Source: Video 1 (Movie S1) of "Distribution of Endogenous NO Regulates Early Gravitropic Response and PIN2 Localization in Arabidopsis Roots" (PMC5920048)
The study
The authors change NO levels in Arabidopsis thaliana seedling roots with a scavenger (cPTIO) or a donor (CysNO), turn the roots relative to gravity, and measure tip angle and growth rate by automated image analysis.

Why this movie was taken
The shared caption for Movies S1–S4 says cPTIO-treated roots, but this file is labelled "Control treatment", so it is probably the untreated (water) reference. It shows four separate seedling roots, one above another, with tips to the right. Seedlings (probably wild type, Col-0) were grown vertically for 3 days, kept 60 min on the treatment medium, then rotated by 90°. Greyscale images from an infrared-sensitive CCD camera; no fluorescent marker. In the assay, images were taken every 2 min for 8 h at 100 px/mm; the movie has only 25 frames, with no printed clock or scale bar, so its frame interval and final scale are unsure.

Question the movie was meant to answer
How do the growth and tip direction of control roots behave over time after the plate is rotated?

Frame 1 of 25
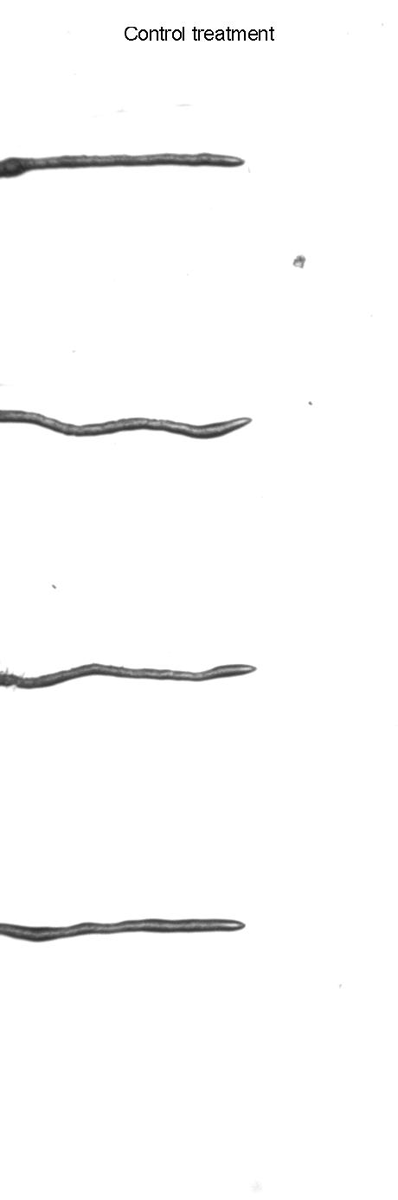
Four Arabidopsis seedling roots have just been laid on their sides, and their tips still hold the direction set before rotation, with no bend yet toward the presumed new "down" (the lower edge of the field).

Each root grows only near its end: the meristem behind the cap makes cells, and the elongation zone stretches them and drives the tip forward. From other work, starch-filled statoliths in the cap's columella cells settle onto the new lower side, PIN carriers shift auxin toward that flank, and the extra auxin slows elongation there. The upper flank outgrows it and the root curves down. None of these molecules is labelled, so the movie can report only the outcome, growth and curvature. NO has been linked to auxin transport and response, and these probably untreated roots should set the normal course against which scavenger and donor are judged.

The starting angles differ: the first and fourth tips lie nearly horizontal, the third tilts slightly upward, and the second points clearly upward, so it probably begins with a larger gravitropic error. The gentle waves in the older parts are fixed records of earlier growth, since mature cells no longer elongate. Hairs near the base of the third root mark such differentiated tissue.

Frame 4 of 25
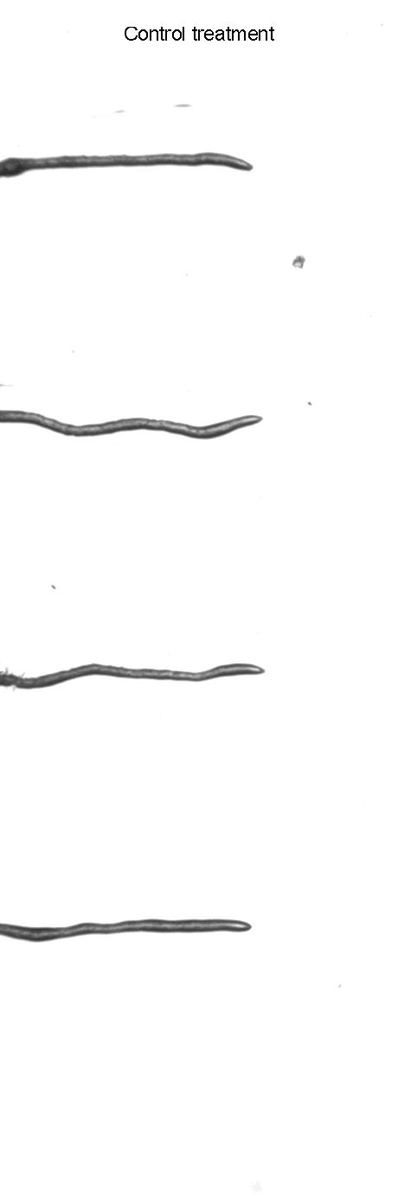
Gravity has begun to steer growth, most clearly in the first root. Its tip dips further in each frame while still advancing, and the curve forms just behind the apex, with the upper flank convex. That fits cells entering elongation stretching faster above than below, as expected if auxin has built up on the lower flank. Auxin itself is not visible, and a passive sag is unlikely because the bend grows steadily and stays confined to the growing zone.

The other roots lag. The third has started to turn down at its end, the second still climbs but its apex is levelling, and the fourth has barely turned. All four have lengthened by a fraction of a millimetre at most, judging by typical root width, so slow bending does not mean stalled growth. The second root's larger starting error has not given it the largest early turn.

The first root's tip was probably already tilted slightly downward at frame 1, which gave it a small head start.

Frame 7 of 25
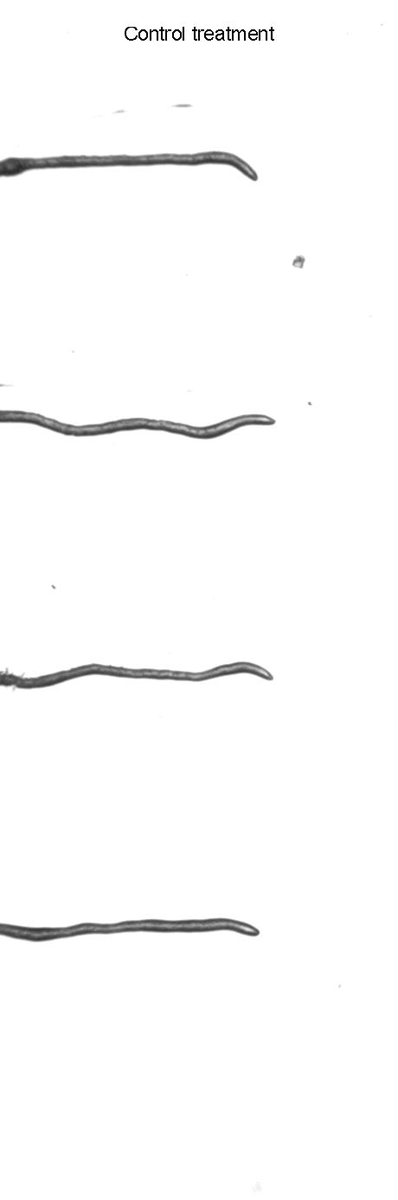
All four roots are now bending toward gravity, so the lag noted earlier was mostly a matter of timing and starting direction. The first root's tip steepens in every frame, from a shallow dip to about 40° below horizontal. The third follows at a little over 25°, and the fourth, nearly straight before, now clearly hooks down by almost 20°. The second root's apex has come from climbing to just below level, a turn of about 15° since frame 4. The first and third turn faster, by about 22–24°, so the second root's larger starting error still has not given it the fastest turn.

The tips advance by similar amounts, about one root width, which is no less than in the previous three frames, so steering has not visibly cost elongation. This suggests that growth is being redistributed between flanks, probably by inhibition below, rather than shut down across the organ.

In the first root, curvature concentrates in the elongating region while the apex beyond stays fairly straight, as if carried round by the cells stretching behind it. The second root's older upward slope persists because those cells have probably finished elongating.

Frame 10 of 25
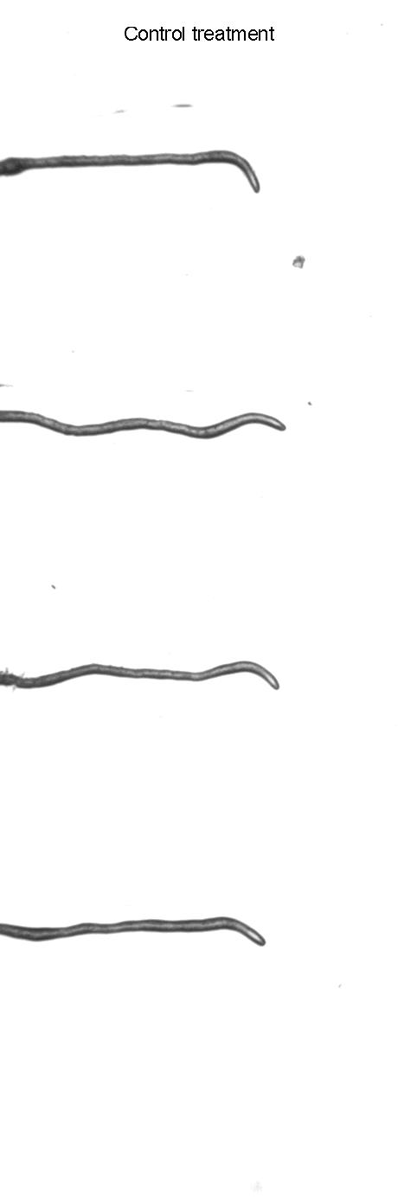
All four roots keep reorienting while they grow, and the second root has crossed from level to clearly below horizontal. The first root leads at roughly 65° below horizontal, the third reaches about 45°, the fourth about 35–40°, and the second about 25°. The first has turned by about 25° since frame 7 and each of the others by 17–19°, so they run similar programmes from different starting angles.

Every root lengthens by about one root width, slightly more in the first two and slightly less in the fourth, whatever its angle. This strengthens the view that elongation is redistributed between flanks rather than suppressed overall.

In the first root, the start of the bend stays put while the apex moves away from it, probably because cells there are finishing elongation and fixing the curve as younger cells continue it. An influential model from other work holds that the auxin asymmetry is reset at a tipping point well before the root reaches vertical, while bending continues [PMC7963156]; later work instead stresses a response graded with angle and questions a fixed tipping point [PMC12646229]. This root turns well past halfway without slowing, which is compatible with a lingering response, but auxin is not visible here.

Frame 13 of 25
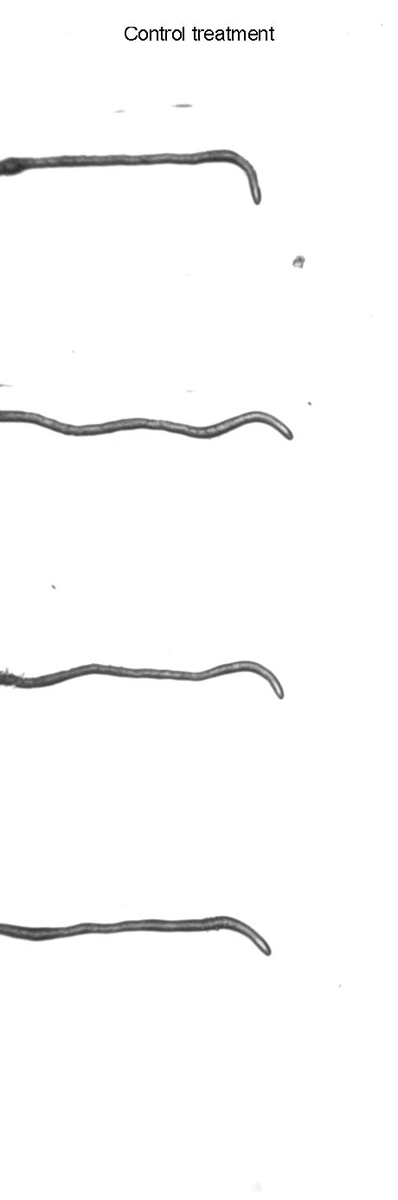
The roots keep converging on gravity, but their turning rates now differ. The first root's tip steepens to roughly 77° below horizontal and the third's to about 60°. The second, which began pointing up, reaches just over 40°, so its larger starting error delayed its arrival without preventing the turn; it and the third now turn fastest, by about 17° each.

The first root's turning has halved, about 12° against 25° in the previous three frames, as its apex nears vertical. A weaker gravity signal would be expected at this angle, since other work finds that both auxin asymmetry and bending rate grow with the angle from vertical [PMC12646229]. Its older shoulder stays fixed while the younger tissue beyond lengthens downward.

The fourth root has also slowed, from about 18° to 12°, ending near 50° with a fairly straight end beyond its bend, although it still has 40° to go. Its flanks are probably elongating a little more evenly than before; why is not visible. All four roots lengthen by about one root width, so neither root's slower turning is a growth arrest.

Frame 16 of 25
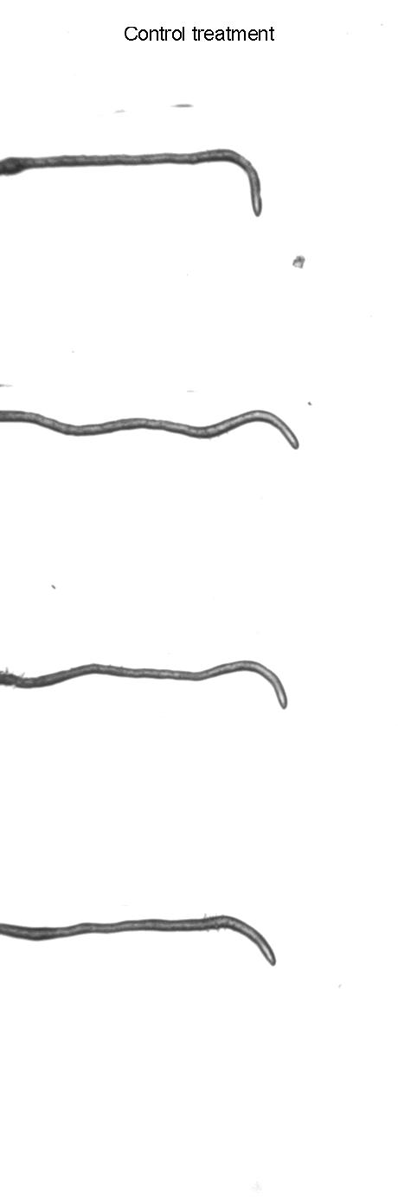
The first root has nearly completed its reorientation: its tip now points about 85° below horizontal and extends almost straight down, turning only 5–10° while still advancing roughly one root width. Turning therefore slows while elongation continues. Its flanks are probably returning to equal elongation as the gravity error shrinks, although auxin is not visible.

The others are still correcting at about twice that rate. The third reaches about 73°, the fourth about 60° and the second about 55°, each turning by roughly 12° with similar tip advance. The root closest to vertical thus turns least and the roots with larger errors turn more, as expected if the growth difference between flanks is graded with the remaining angle, as other work on Arabidopsis reports [PMC12646229]. The match is loose, because these three turn equally despite errors that differ by almost 20°.

On the fourth root, hairs become more distinct just behind the start of the bend. Arabidopsis root hairs normally emerge as epidermal cells finish elongating, so this supports the view that the base of the curve is being fixed by maturation.

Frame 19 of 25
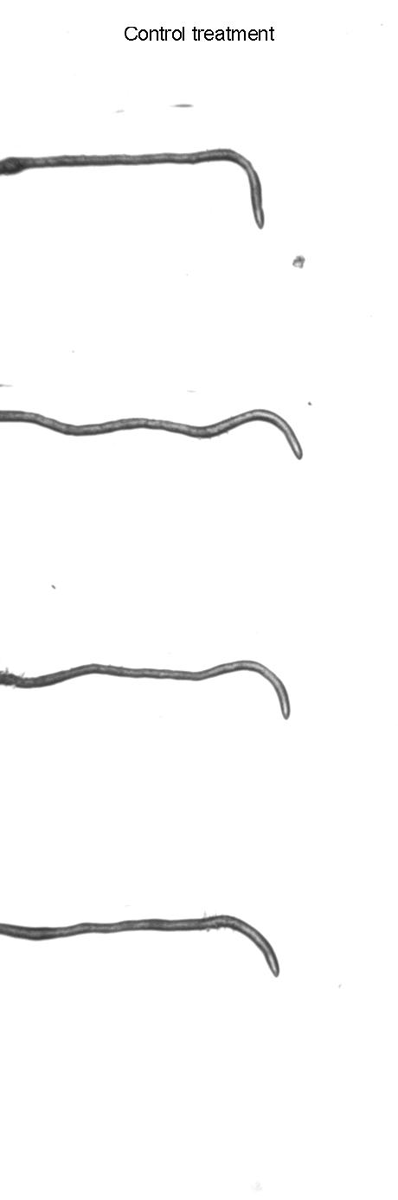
The first root has stopped steepening but not growing: its apex eases back from about 85° to about 79° below horizontal while it still advances about one root width, and the tip drifts slightly outward as it descends. The original lower flank has therefore probably begun to elongate slightly faster than the upper one, leaving a small uncorrected angle. A weak gravity stimulus near vertical, contact with the medium, or a small swing of the kind growing roots often make could each explain this, and a few degrees cannot separate them.

The other roots keep correcting. The third reaches about 81°, the fourth about 70° and the second about 66°, with similar tip advance. The third, nearest vertical of these, turns by about 8°, the other two by 10–11°, so turning eases only gradually as the error shrinks. That argues against an early end to bending. The older shoulders keep their shape, so new curvature is still being added only in the growing tissue nearer the tips.

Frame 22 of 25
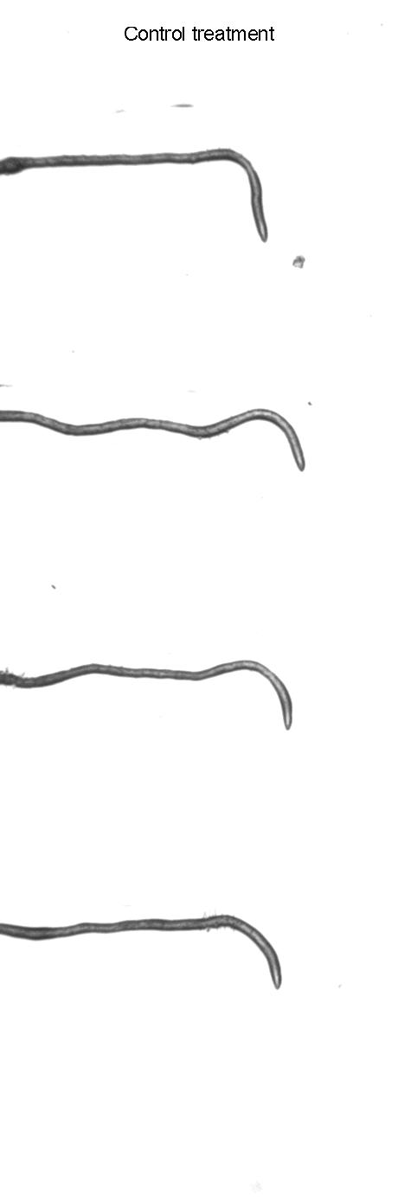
The first root is now bending slightly back from vertical while the other three keep turning toward it. Its apex points about 76° below horizontal and is shallower than the nearly upright segment behind it, leaving a faint reverse curve. The drift has persisted since frame 16, which strengthens the view that the original lower flank is elongating slightly faster. The tip has not visibly passed vertical, so correction of an overshoot is unlikely. Circumnutation, surface contact or autotropic straightening, described in other plant organs, could each explain it.

The third root is now closest to vertical, at about 86°, the fourth reaches about 80° and the second about 75°. The fourth again gains roughly 10°, as much as in the previous three frames although its remaining error has fallen, while the second and third gain about 8° and 5°. Its growth asymmetry has clearly not run out. All four tips still advance about one root width, whichever way they are turning, so steering remains separable from overall elongation.

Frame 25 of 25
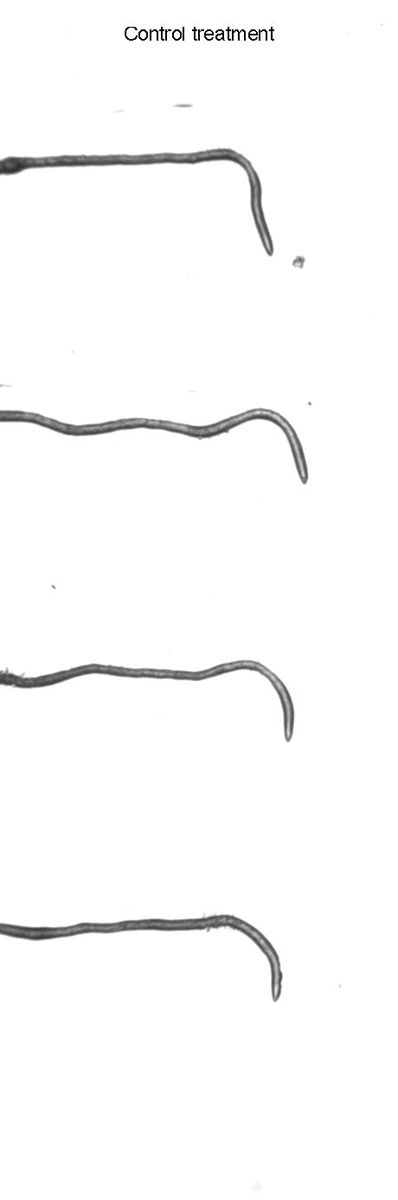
By the end, gravity has brought three roots to or near vertical, while the first settles at an offset. The third now points almost straight down and advances along that line. The fourth makes the largest turn, again about 11°, and just passes vertical, its tip now moving back beneath the older root. It turned this much with almost no error left, so its growth asymmetry has probably outlasted the signal that started it. Auxin response fading more slowly than the gravity signal could explain this. A small lump, perhaps loosening cap cells or moisture, stands out on its outer flank about two root widths behind the tip, but the steady turning began before the lump was distinct, so local contact there is unlikely to be the main cause. The second reaches about 77° and is turning only slowly, by about 3°.

The first root's reverse curve sharpens, with its apex now near 72°, so the drift was not measurement noise. Its cause remains open.

All four tips still advance about one root width or slightly more. These control roots therefore show sustained elongation with reorientation of variable timing and endpoint; the role of NO can be judged only against treated roots.

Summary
Arabidopsis roots steer by growing unequally. From other work, statoliths settling in the cap redirect auxin to the lower flank, where it slows elongation, so the upper flank outgrows it [PMC7963156]. The movie shows only the resulting growth and curvature. At frame 1 the tips keep their pre-rotation directions: two are near horizontal, the third tilts up slightly and the second by almost 20°. The first root turns clearly by frame 4, and all four are turning by frame 7. By frame 13 their tips dip roughly 40–77°. The first peaks near 84° at frame 16, then drifts back to about 72° by frame 25. The second reaches about 77° and the third vertical, while the fourth just passes it. All tips keep advancing, and older shoulders hold their shape, probably because cells there have finished elongating. The total growth is seven to nine root widths, or 0.9–1 mm if the assay scale of 100 px/mm was kept. If the movie spans the 8 h assay, frames are about 20 min apart.

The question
Control roots turn downward while growing throughout. Turning is fastest between frames 4 and 10, at about 14–25° per three frames. It then eases as the tips near vertical, reversing slightly in the first root, while the fourth keeps turning 10–12° per three frames to the end. From frame 7 on, turning is broadly larger where the remaining angle is larger, as other work reports for Arabidopsis [PMC12646229], with the fourth root's last turn as the exception. Each root lengthens by about one root width per three frames. Growth is slowest in frames 1–4, at about half a root width in the fourth, and does not fall off later. Tip angle therefore changes without growth arrest, and its timing and endpoint vary between roots. The movie answers the question clearly for direction and continued growth, but only partly for rates: frame interval and scale are uncertain, and there are only four roots.

The companion movies show what treatment changes. If their plates are oriented the same way, five of twelve cPTIO-treated roots end pointing upward by more than 10°, one stays unbent and does not grow, one ends near horizontal, and the rest bend down to different degrees. Many of the growing ones also slow through the movie. The consistent downward turn and undiminished growth here are thus what the treated roots lose, but the numbers are too small for more than that.

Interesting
1. The first root curves back from near vertical (frames 16–25) without visibly overshooting. This could be circumnutation, surface contact or autotropic straightening. I am confident in the curve, not its cause. Longer recordings, agar of different stiffness and an auxin-response reporter such as DII-VENUS would help separate these.

2. The fourth root turns about 11° in frames 22–25, when almost no gravity error remains, and just passes vertical. Bending may outlast the gravity error. A small lump on its flank becomes distinct only in frames 24–25, after the steady turning was under way, so contact there is a weaker explanation. I have low to moderate confidence, since the swing past vertical is only a few degrees. Later frames, higher magnification and auxin imaging would test it.

3. All four roots grow least in frames 1–4, most clearly the fourth, even when growth is measured along the curved midline. Elongation may be recovering from transfer or rotation, or briefly slowed by auxin as bending begins. The slow start is fairly secure but its cause is not. Midline tracking in many roots, with transferred but unrotated controls, would distinguish these.

